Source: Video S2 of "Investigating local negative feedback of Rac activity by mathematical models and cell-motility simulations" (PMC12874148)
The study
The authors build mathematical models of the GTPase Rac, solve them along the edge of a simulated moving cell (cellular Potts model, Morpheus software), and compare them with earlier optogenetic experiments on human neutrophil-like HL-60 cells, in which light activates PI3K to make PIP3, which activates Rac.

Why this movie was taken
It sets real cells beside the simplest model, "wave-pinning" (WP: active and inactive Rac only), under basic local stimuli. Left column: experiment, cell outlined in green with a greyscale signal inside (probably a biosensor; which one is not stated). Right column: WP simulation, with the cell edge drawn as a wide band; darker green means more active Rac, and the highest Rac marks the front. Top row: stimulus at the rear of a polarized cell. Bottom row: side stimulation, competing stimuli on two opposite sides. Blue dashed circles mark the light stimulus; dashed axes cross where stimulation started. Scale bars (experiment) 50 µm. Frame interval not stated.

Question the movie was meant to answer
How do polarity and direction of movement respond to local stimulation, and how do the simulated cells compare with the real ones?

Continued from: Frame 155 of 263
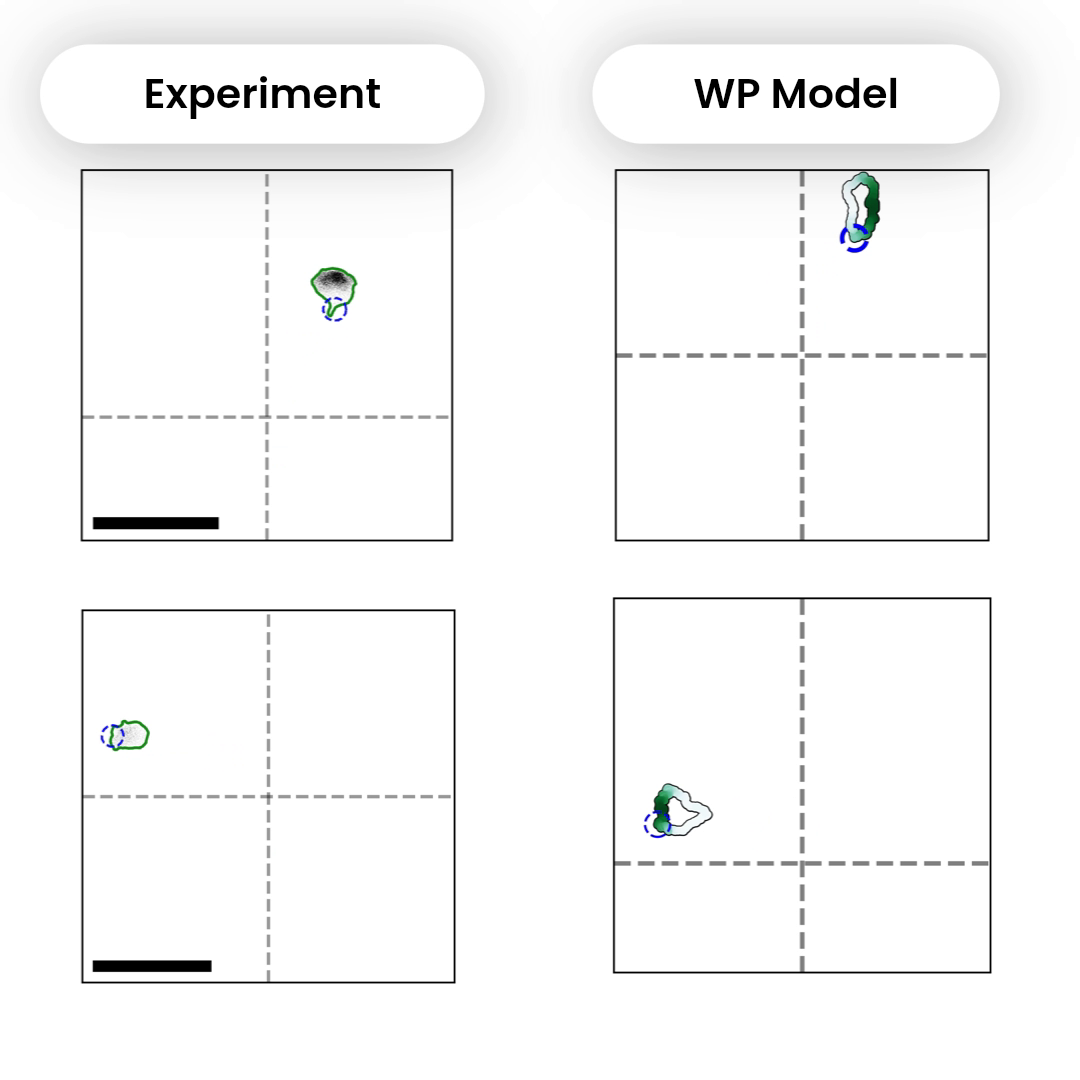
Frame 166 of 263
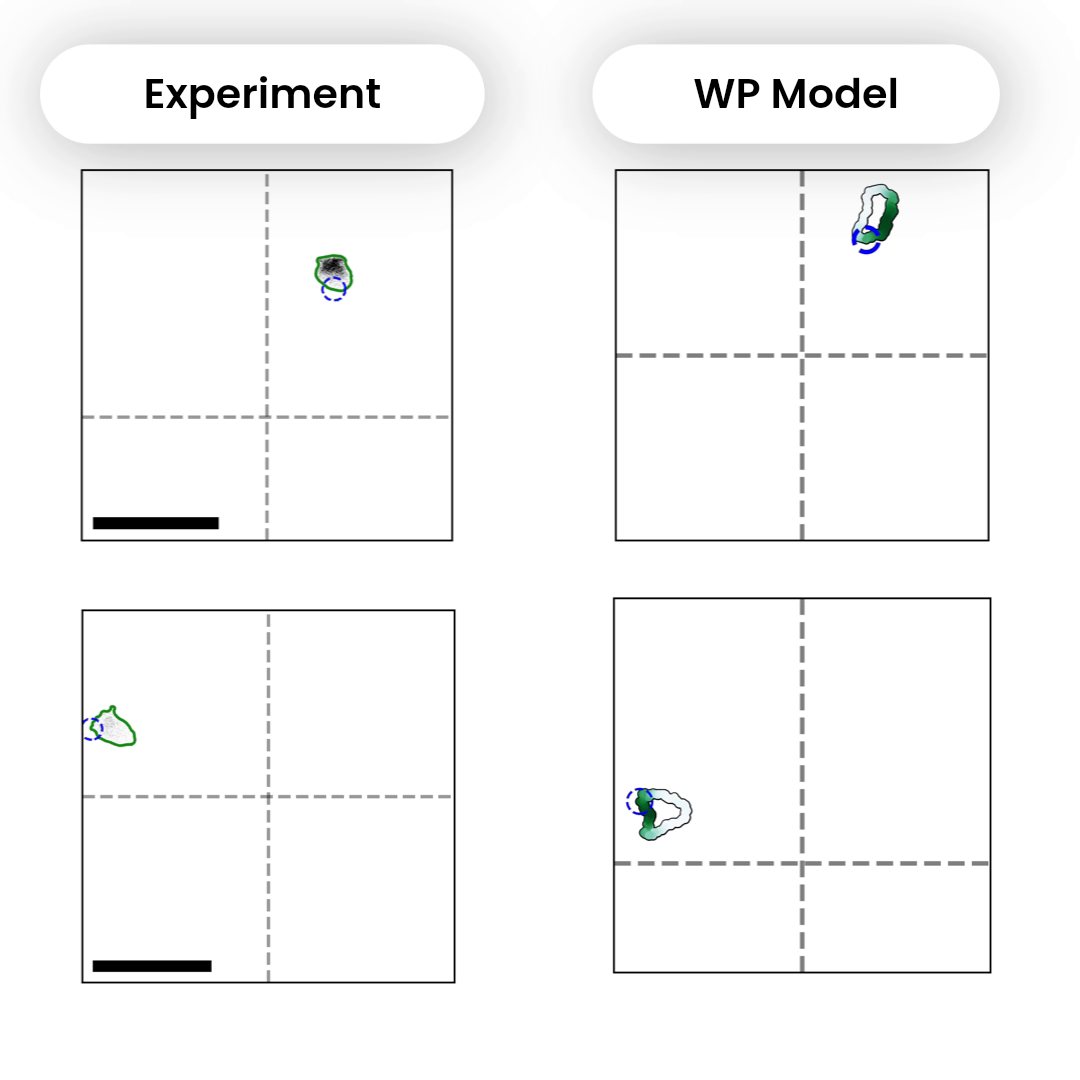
The rear-stimulated model has now begun to reverse by turning. Its old front withdraws by roughly a sixth of the cell's length and pales, mainly on the trailing flank, while the Rac peak moves down the leading flank to border the light and the lit rear strengthens to intermediate or higher. Still one continuous cap, it pushes the cell sideways and slowly backward. The border alone would not explain this retreat, because Rac also falls at the old front.

The HL-60 cell instead snaps in its lit tail spike early, by about 10 µm, while its front advances about 5 µm. The frontal signal stays dense and the rounded, lit rear stays faint, so polarity holds despite the shape change.

In the side-stimulated model, light jumps to the opposite front corner; Rac rises there and weakens at the previously lit lobe, suggesting that light biases competition within the cap. The HL-60 partner advances about 7 µm, its rear about 5–6 µm, and late on a small side protrusion appears near the front. No opposing stimulus is visible.

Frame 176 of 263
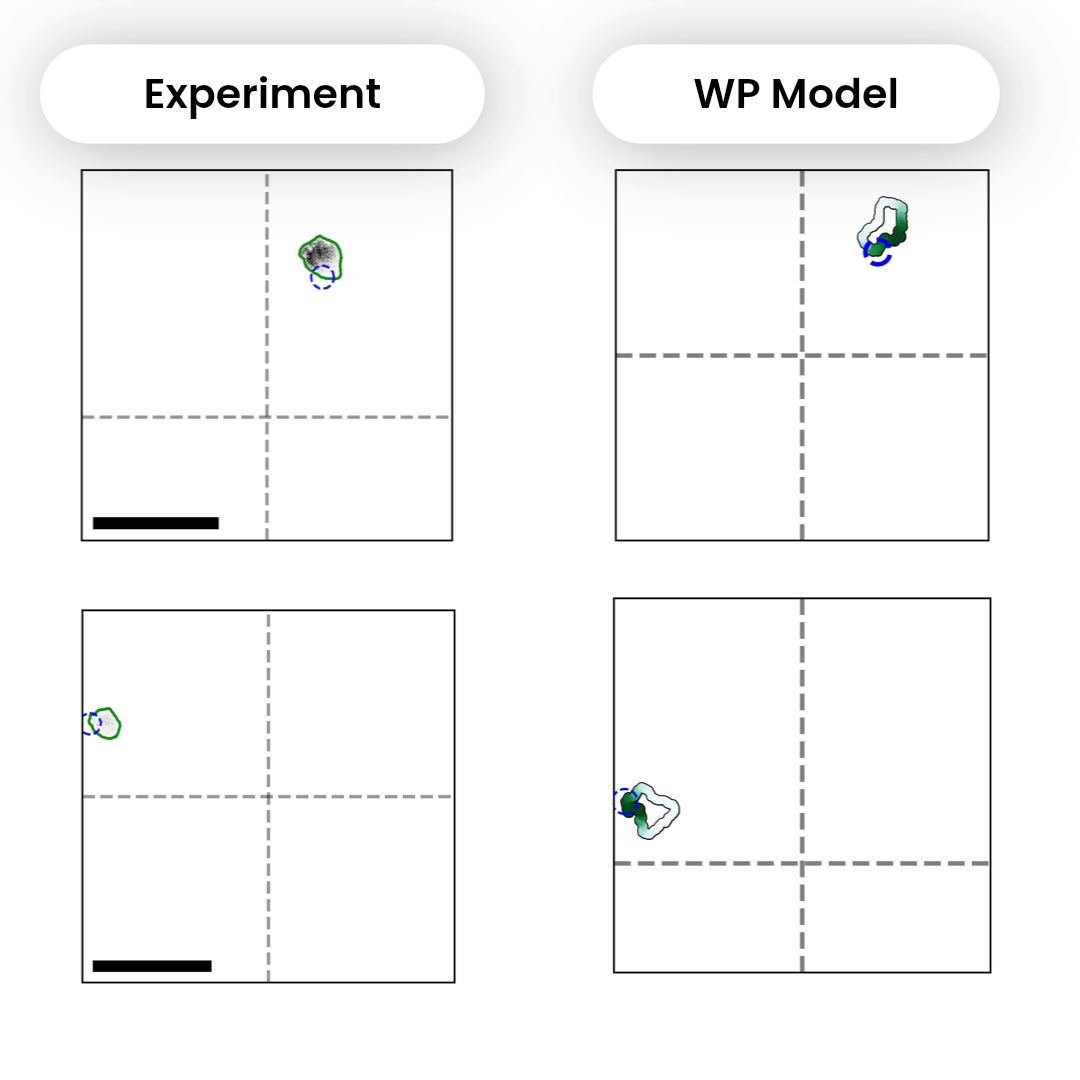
The rear-stimulated model has now completed its reversal of direction: the lit rear has become the front. The lit lobe rises to high active Rac, although the peak itself still sits on the flank corner just outside the light, while the old front pales further and withdraws by nearly a quarter of the cell's length. The lit end advances by nearly as much, so the body moves backward. Because the peak arrived along the flank as one continuous cap, wave-pinning reversed by rotation, without a second front.

The HL-60 cell has not reversed, but its front begins to slide. It pushes out a side corner, then bulges its front, advancing about 8 µm and veering about 6 µm sideways. Its signal spreads back through the body in patches and shifts toward the veering side, its axis turning by about 50° together with the direction of movement, yet it stays low at the lit rear, which follows by about 5 µm. This could be the start of a turn or spontaneous wandering.

In the side-stimulated model, the lit corner becomes a Rac-rich nose as its rival pales, strengthening the case for light-biased competition within the cap. The HL-60 partner loses its small side protrusion and draws its tail in by about 6 µm while its front nearly pauses, leaving a rounded body. No opposing stimulus is visible.

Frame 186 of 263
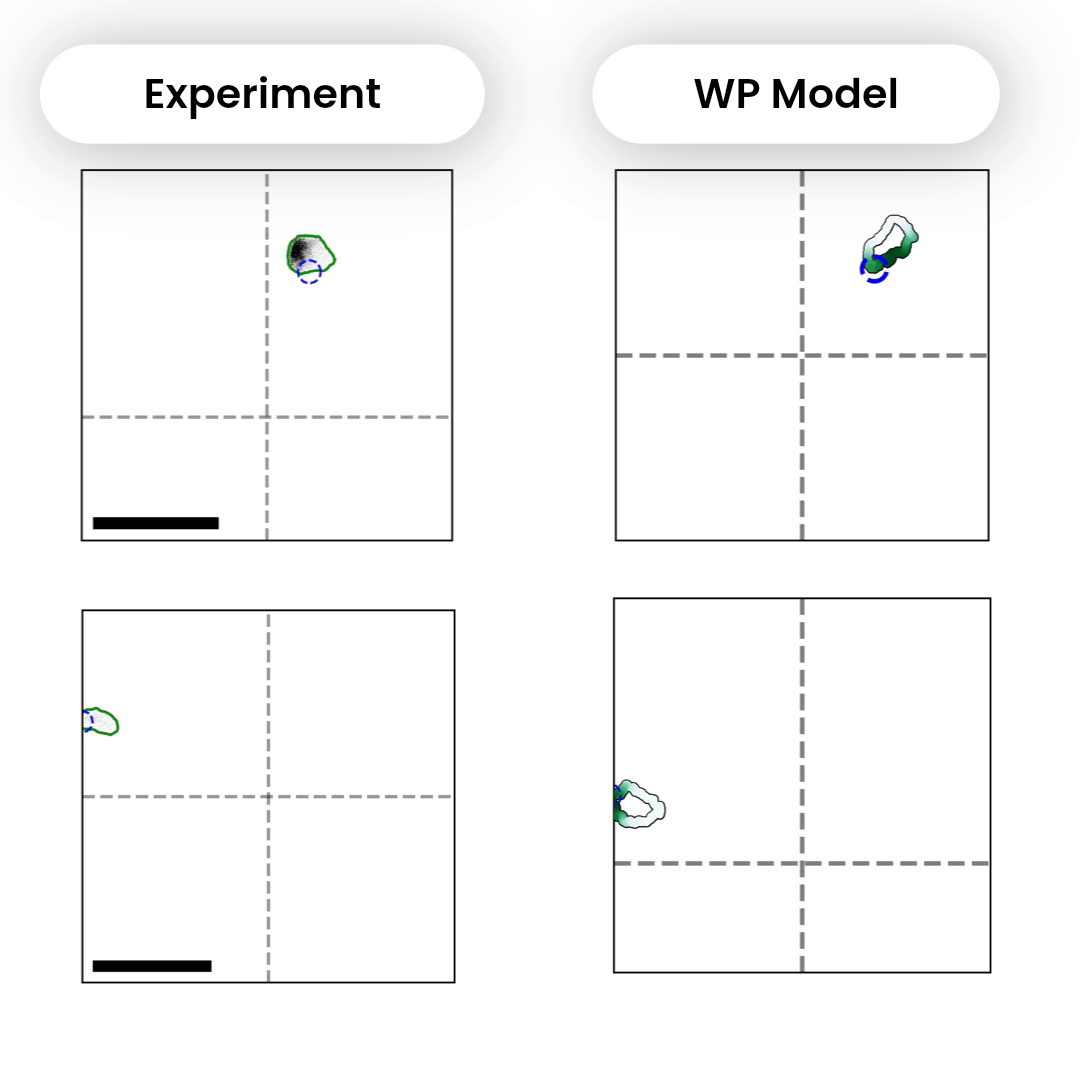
The rear-lit HL-60 cell now turns in earnest, although no front has formed in the light. Its old leading edge stops advancing while the side it was already veering toward moves about 5 µm. The patchy signal regathers as a dense cap there, nearly at right angles to the original course, and the opposite side tapers into what looks like a new tail. One front has therefore slid around the edge, though spontaneous wandering could equally explain a turn that does not yet point at the light.

The rear-stimulated model keeps moving backward, both ends shifting by nearly a third of its length. Its Rac peak stays just beside the light, the lit lobe stays high but below it, and the far flank pales, consistent with one cap sharing limited Rac.

The side-stimulated HL-60 cell stretches toward the light while its tail hardly moves. Both side-stimulated fronts are now passing out of view, so neither can be read reliably. No opposing stimulus is visible.

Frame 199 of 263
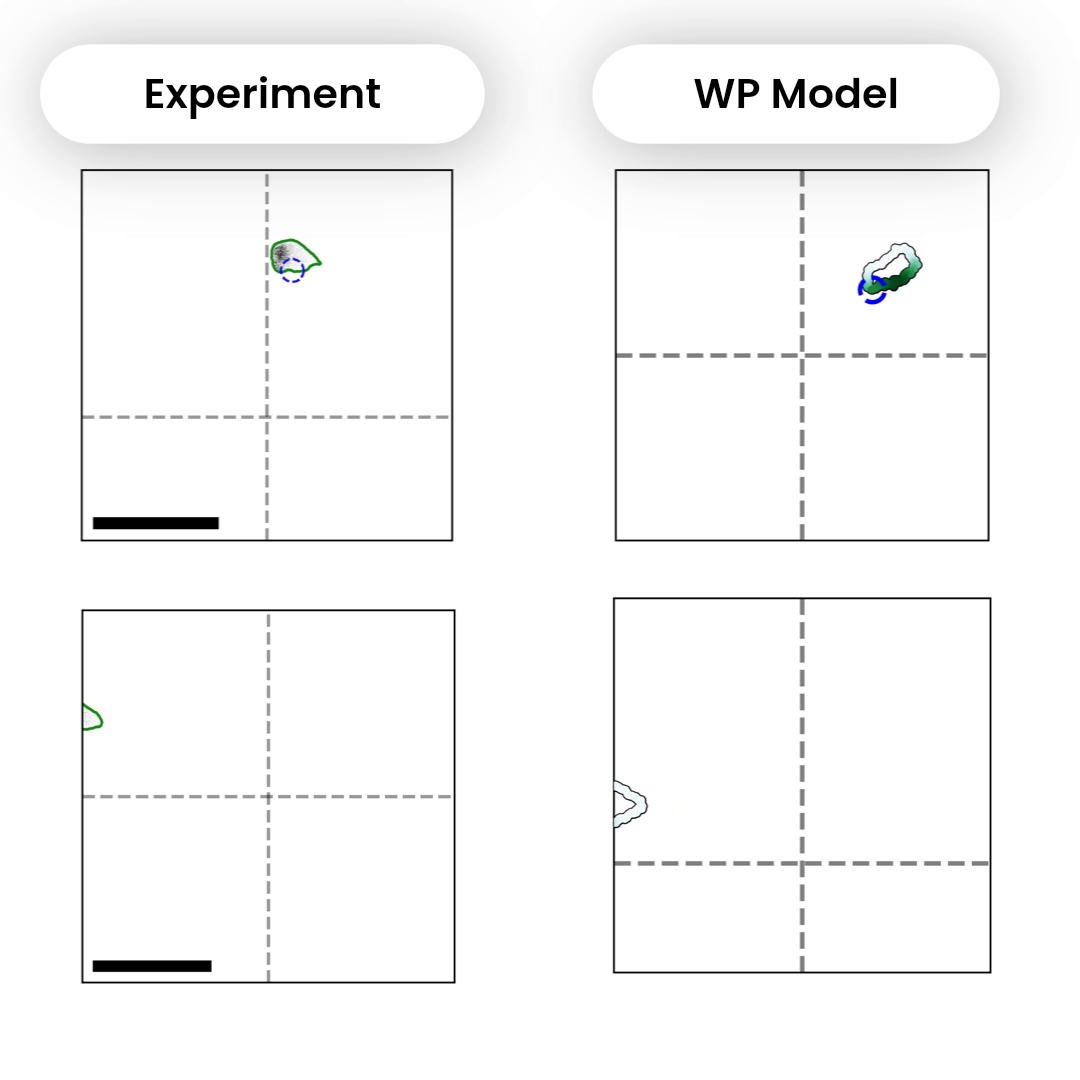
The rear-lit HL-60 cell completes its turn away from its original course, but it still has no front in the light. The newly dominant side advances about 6 µm while the opposite side stretches into a thin tail, then snaps in by about 5 µm. This confirms the suspected new tail and fits delayed adhesion release. Signal weakens but stays highest at the leading side. The lit flank is slightly hollowed, so light-guided rotation remains uncertain.

The model instead keeps moving toward its original rear. Its Rac-rich flank swings across the direction of travel, with the light at one end, while the far flank pales further. Light thus biases the cap without making its peak coincide with the spot.

Both side-stimulated cells leave the field, the real tail lagging and then coming in quickly, the model's Rac-poor tail following more evenly. The model cell passes the panel edge unhindered, so a wall there looks less likely to explain the upper model's turn. No opposing stimulus has appeared.

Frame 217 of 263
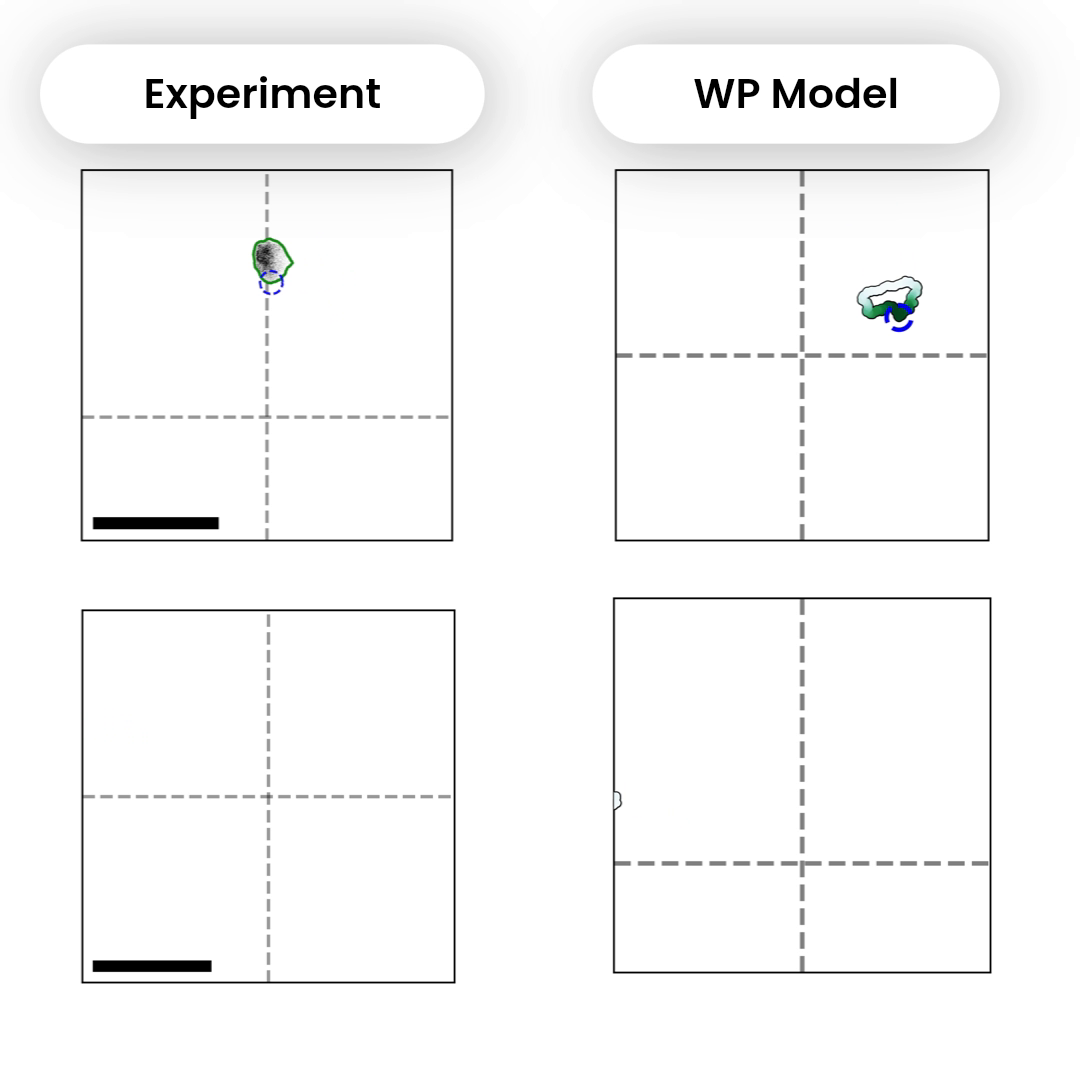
The rear-lit HL-60 cell pushes its lit flank outward for the first time, so light-guided rotation looks more plausible. That flank, hollowed before, bulges about 4 µm into the light. The signal darkens and spreads back through the body, yet stays densest at the leading side and fainter under the light. The bulge could therefore be early PIP3–Rac protrusion, or simply rounding as the tail comes in. The tail lags at first, then retracts quickly, about 11 µm against about 7 µm at the front, another stretch-and-release step.

The model keeps moving toward its original rear, now as a wide fan: its Rac-rich flank has become the whole leading edge and the opposite side trails, nearly Rac-free. The light shifts from one corner to mid-front, where the peak now lies, and the peak largely stays there when light briefly returns toward that corner, as expected of a self-sustaining cap.

The side-stimulated HL-60 cell has left and only the model's Rac-poor tail tip remains. No opposing stimulus was visible, so this pair shows side-guided turning, not competition.

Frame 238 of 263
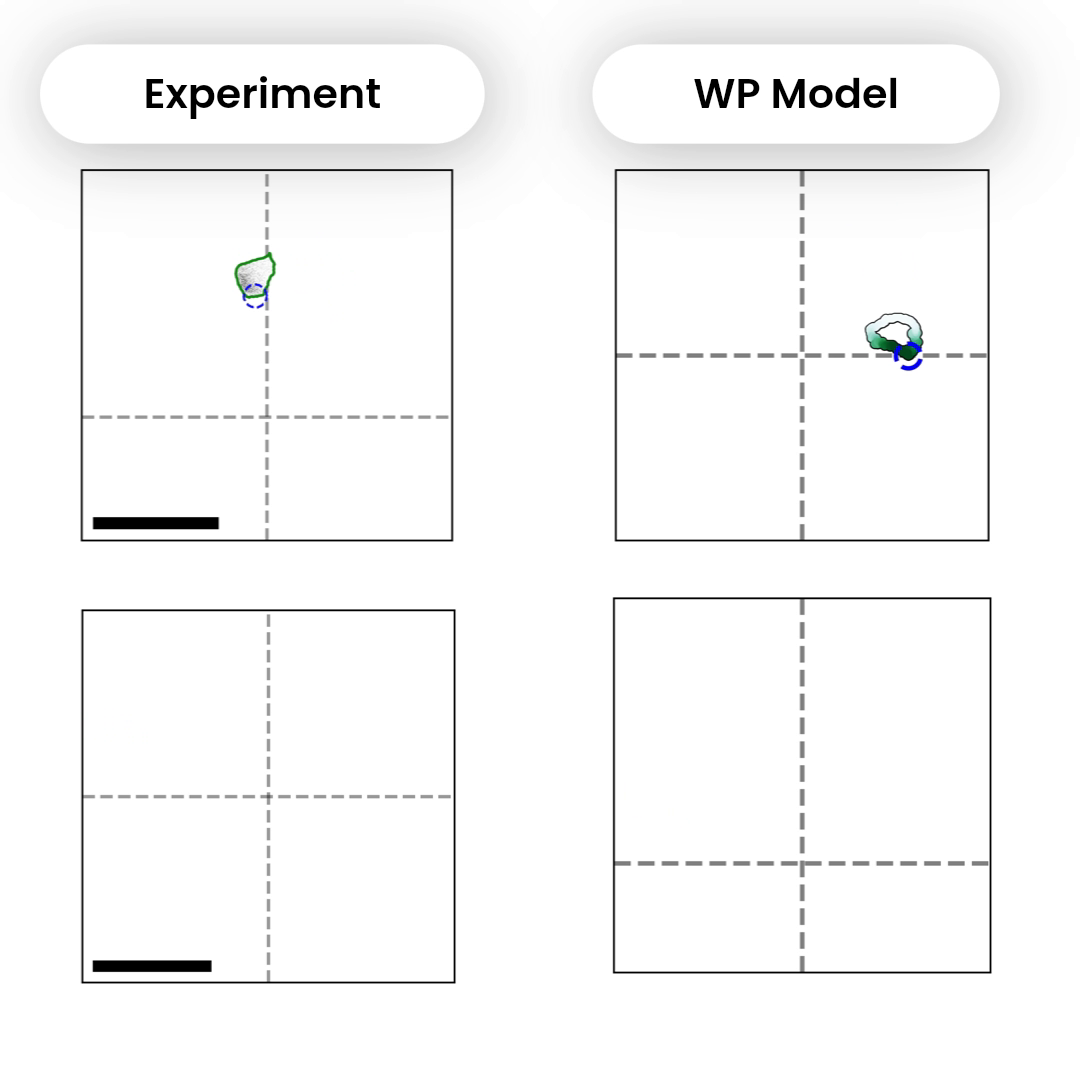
The rear-lit HL-60 cell has now turned back: it moves diagonally, partly toward its original rear, with the light at its leading end. Its lit edge advances about 6 µm and its previous leading side about 7 µm, while the old front withdraws about 6 µm and its far corner is drawn into a pointed tail. The signal fades strongly overall, but what remains is strongest toward the lit half. This supports last frame's bulge as the start of reorientation more than mere rounding. Because the dominant side went from front to flank to lit end, the cell, like the model, probably rotated one front, only later; RhoA–myosin at the rear may account for the delay, and spontaneous turning may have helped.

The model advances by most of its own length. Its wide fan rounds up, and Rac gathers into a nose at the lit corner while the rest of the leading edge weakens and the rear stays pale, again light-biased competition within one cap.

The side-stimulated model cell has now left too.

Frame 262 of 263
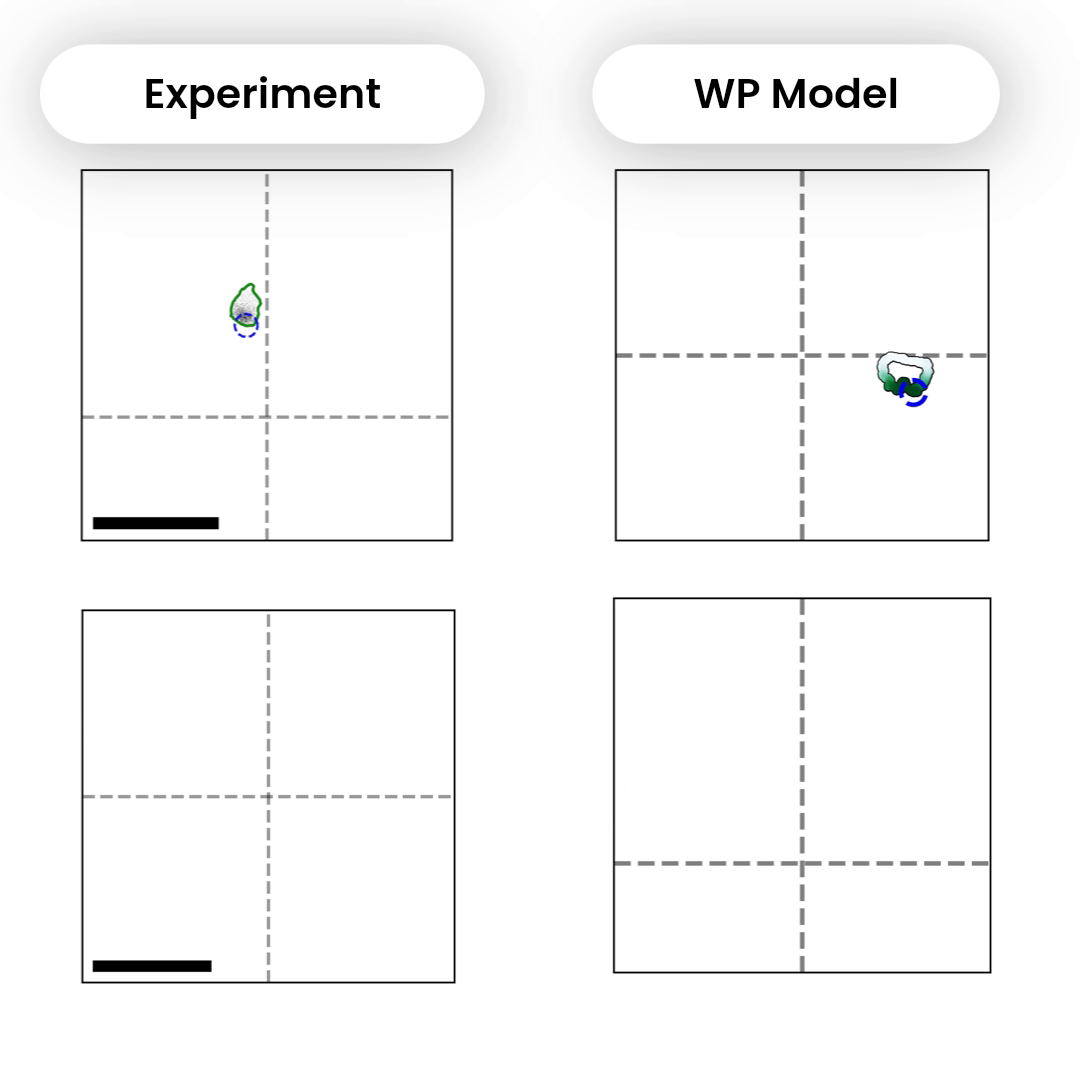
The rear-lit HL-60 cell completes its reversal: it now migrates almost straight toward its original rear, with a real front in the light. Its lit end and its rear each advance about 12 µm, so protrusion and retraction are matched. The old front first shows two corners, then resolves into one pointed tail opposite the light, while the body narrows from about 16 to 12 µm. The signal stays faint midway, then regathers at the lit end. This alignment makes spontaneous turning alone a weaker explanation for the reversal, although one cell cannot exclude it; in the published rear-light assay, HL-60 cells also tended to make such u-turns (PMC10553818).

The model keeps its reversed direction, advancing by about its own length. Its lit nose gives way to a broader, lobed Rac-rich front as the light wanders between mid-front and corner, so that lobe's win was temporary. The cap stays single, grading down both flanks to a Rac-poor rear. Both cells thus reverse by turning; the real one turns later in the movie, perhaps because of RhoA–myosin or other feedback missing from wave-pinning, though the two clocks may differ.

